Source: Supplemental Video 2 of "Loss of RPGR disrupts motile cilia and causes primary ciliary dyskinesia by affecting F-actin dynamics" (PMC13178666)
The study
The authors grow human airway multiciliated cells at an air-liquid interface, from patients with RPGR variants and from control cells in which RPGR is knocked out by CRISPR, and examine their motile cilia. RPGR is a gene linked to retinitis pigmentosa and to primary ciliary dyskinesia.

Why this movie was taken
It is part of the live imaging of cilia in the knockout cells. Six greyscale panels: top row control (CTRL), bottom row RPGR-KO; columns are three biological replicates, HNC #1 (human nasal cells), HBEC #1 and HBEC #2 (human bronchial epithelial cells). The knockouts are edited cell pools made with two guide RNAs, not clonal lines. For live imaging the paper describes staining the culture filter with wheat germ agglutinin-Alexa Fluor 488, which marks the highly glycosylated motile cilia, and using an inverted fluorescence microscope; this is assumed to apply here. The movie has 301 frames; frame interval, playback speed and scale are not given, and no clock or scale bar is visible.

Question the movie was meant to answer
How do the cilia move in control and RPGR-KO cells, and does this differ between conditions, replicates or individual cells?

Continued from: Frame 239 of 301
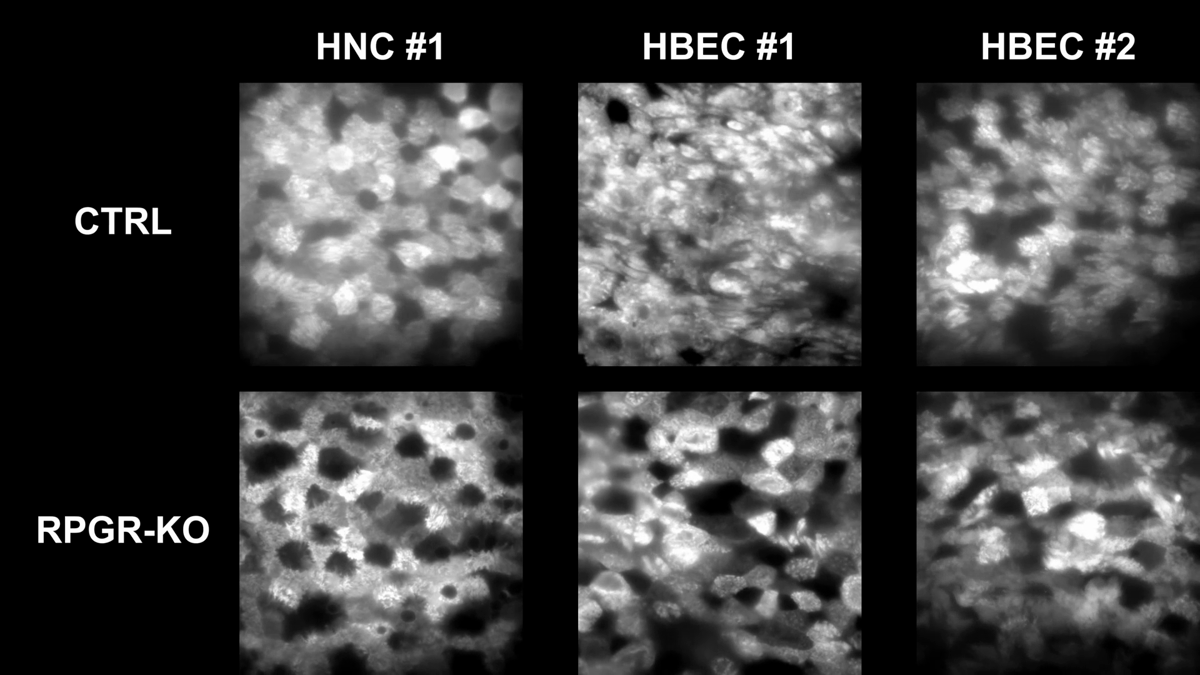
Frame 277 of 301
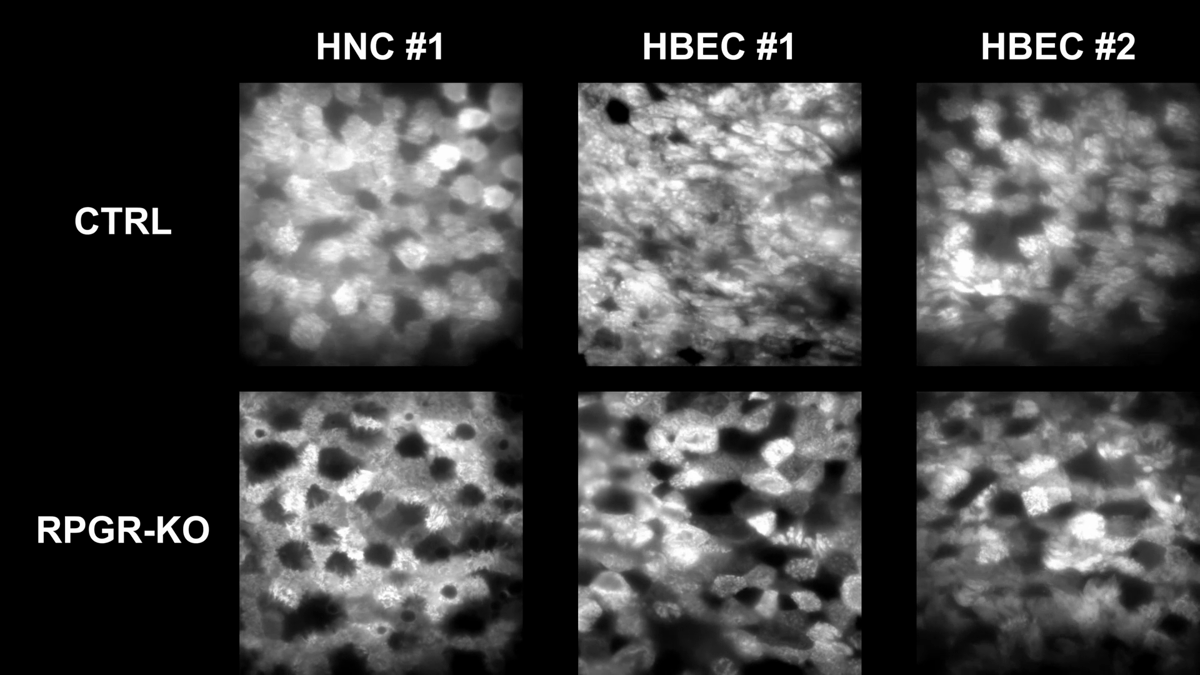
Control HBEC #1 cilia repeat their strokes quickly enough to open and close the same gap several times. The lower-left triangular gap clears about every 13 frames, three times in this stretch, whereas the lower-right edge and the dark patch left of centre follow shorter and less regular cycles. Frame-to-frame motion is gradual enough that a faster hidden beat is unlikely. These separate rhythms again argue for coordination that is local.

In control HBEC #2, lower-left tufts smear into streaks again while others stay compact. In control HNC #1, some striped or rounded tufts blur into their neighbours, probably as shafts bend through focus.

Knockout HNC #1 still shows no resolvable stroke. In knockout HBEC #1, the striped tuft's bundles lean apart, overlap and end side by side, in cycles of about 15 frames, while the outermost tuft of the row across the field beats about every seven. In knockout HBEC #2, upper-right streaks shorten and blur around bright cells that keep their places. Surviving motility therefore stays in the same cells, pointing to stable differences between cells rather than intermittent beating.

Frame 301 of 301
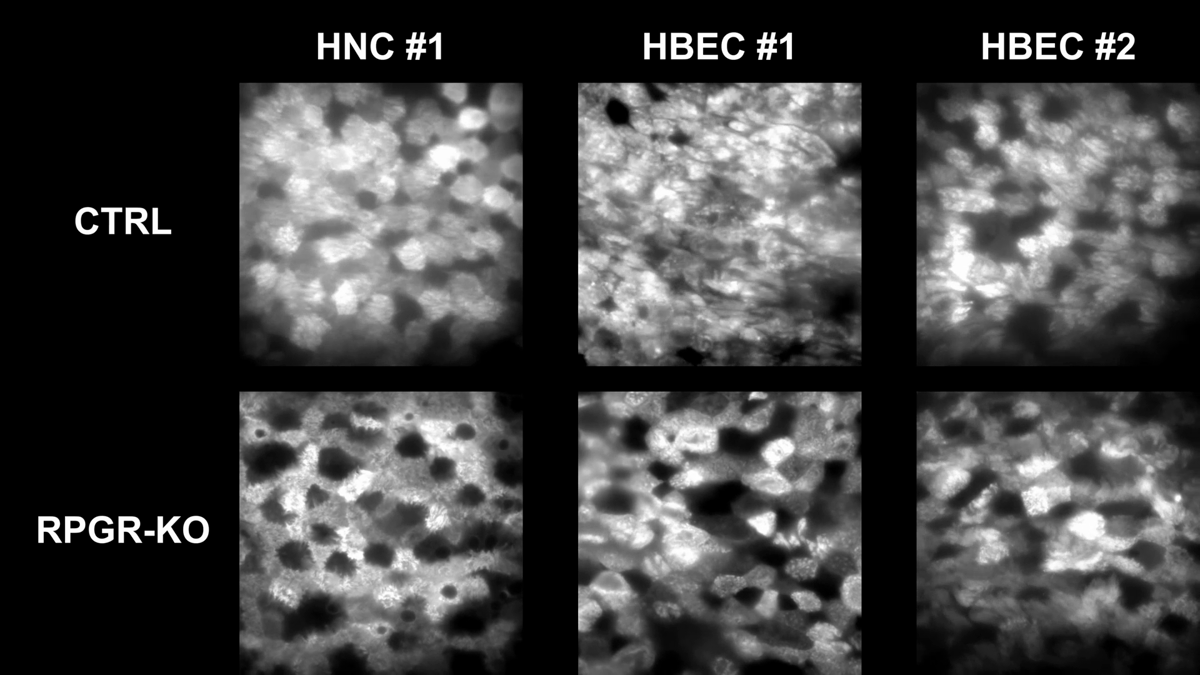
Control cilia are still beating at the end. In HBEC #1, shafts uncover the lower-left triangle about 12 frames apart, while those around the gap near the lower edge return about every eight, so beating is rhythmic without one period for the carpet. Control HBEC #2 tufts change between streaked and striped; control HNC #1 changes are smaller.

Knockout HNC #1 cilia show no resolvable stroke, although one tiny patch brightens and dims by a few percent about every 11 frames, perhaps a weak twitch. In knockout HBEC #1, the striped tuft ends with its outer bundle leaning away from the others, and the row of tufts across the field still beats faster. Knockout HBEC #2 cilia smear into streaks in the lower region and shift around bright cells that stay in place.

Visible stroking is therefore absent in one knockout field, confined to a few groups of cells in another and widespread but patchy in the third, although cilia are present in all. This suggests that RPGR loss can impair beating in cells that still make cilia. Disturbed protein delivery through the transition zone is one possible cause. Altered actin is another, since RPGR loss disrupts actin turnover in a non-airway cell line [PMC12663625]. Mixed editing could explain the moving cells, but one field per culture cannot exclude local differences.

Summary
Airway multiciliated cells propel mucus when dynein motors bend hundreds of cilia per cell in coordinated strokes. All six cultures bear cilia that bind wheat germ agglutinin. From frame 1 to 301, control cilia bend repeatedly above stationary cells. HBEC #2 tufts alternate between streaked and compact about every six frames. HBEC #1 shafts sweep over and uncover the same gaps, typically every six to nine frames but about every 13 at the lower left, so regions drift in and out of phase and coordination looks local. HNC #1 moves less widely and less regularly; even among its rounded upper-right cells, one beats about every six frames (87 to 117).

Knockout HNC #1 cilia keep one texture throughout, with no resolvable stroke; one tiny patch pulses faintly about every 11 frames. In knockout HBEC #1, most cells hold still, but several tufts beat. The striped tuft's bundles overlap (45, 121), separate (125, 201) and lean apart (163, 301) in a regular 15-frame cycle, and a row of tufts across the field beats every seven to nine frames. In knockout HBEC #2, many lower and upper-right cilia keep beating every four to seven frames around bright cells that change little. RPGR loss therefore appears able to impair beating in cells that still make cilia. How it does so is not visible; altered protein delivery through the transition zone and altered actin are guesses.

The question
Partly answered. Control cilia move in all three replicates, most widely in HBEC #1. Regular beating was detectable in about 69%, 99% and 89% of the stained area in control HNC #1, HBEC #1 and HBEC #2, against about 0%, 10% and 59% in the matching knockouts, so motion is reduced in all three but very unevenly. The surviving beat also differs: the striped tuft in knockout HBEC #1 is about half as fast as most of its control (typically seven frames per cycle), whereas moving cilia in knockout HBEC #2 cycle no more slowly than their control (typically about five frames against six). Cells differ within a field, shown best by the moving tufts among still neighbours at frames 45, 125 and 201. Comparing rates assumes that all panels share a frame rate. The movie does not give frequency in hertz, stroke shape or mucus transport; focus affects the areas, and small vibrations could be missed. The lectin itself may slow beating somewhat: it lowered frequency by about 15% in mouse trachea [PMC7468155]. With one field per culture and no genotype for each cell, mixed editing, variable RPGR dependence and local differences remain possible.

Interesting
1. In knockout HBEC #1, nearby tufts keep separate, steady rhythms: the striped tuft repeats every 15 frames, cilia adjoining it every 19 or 20, and the row across the field every seven to nine. Their motion is probably cell-autonomous (fairly confident); whether they retain RPGR is unknown. Some control cilia are also slow, so slowness alone does not mark a null cell. Staining the same cells for RPGR and dynein arms after imaging would test this. The bundling could reflect spaced basal bodies or sticking, which basal-body staining would distinguish.

2. Knockout HBEC #2 has fewer moving cilia but no slower beat in those that move. RPGR loss might therefore stop or stiffen some cells without slowing the rest, or the movers might be unedited (tentative). Near-normal frequency alongside disorganised, stiff or immotile cilia has been reported in RPGR carriers [PMC10968961]. Sorting clones by genotype before differentiation would separate the two.

3. Control HBEC #1 regions drift in phase despite aligned shafts. A shared rhythm fades over about a cell width, suggesting that local coupling does not lock neighbouring cells together (moderately confident). Bead tracking, altered fluid viscosity and mixed cultures with known numbers of immotile cells could show how much coordination the tissue needs to move mucus.

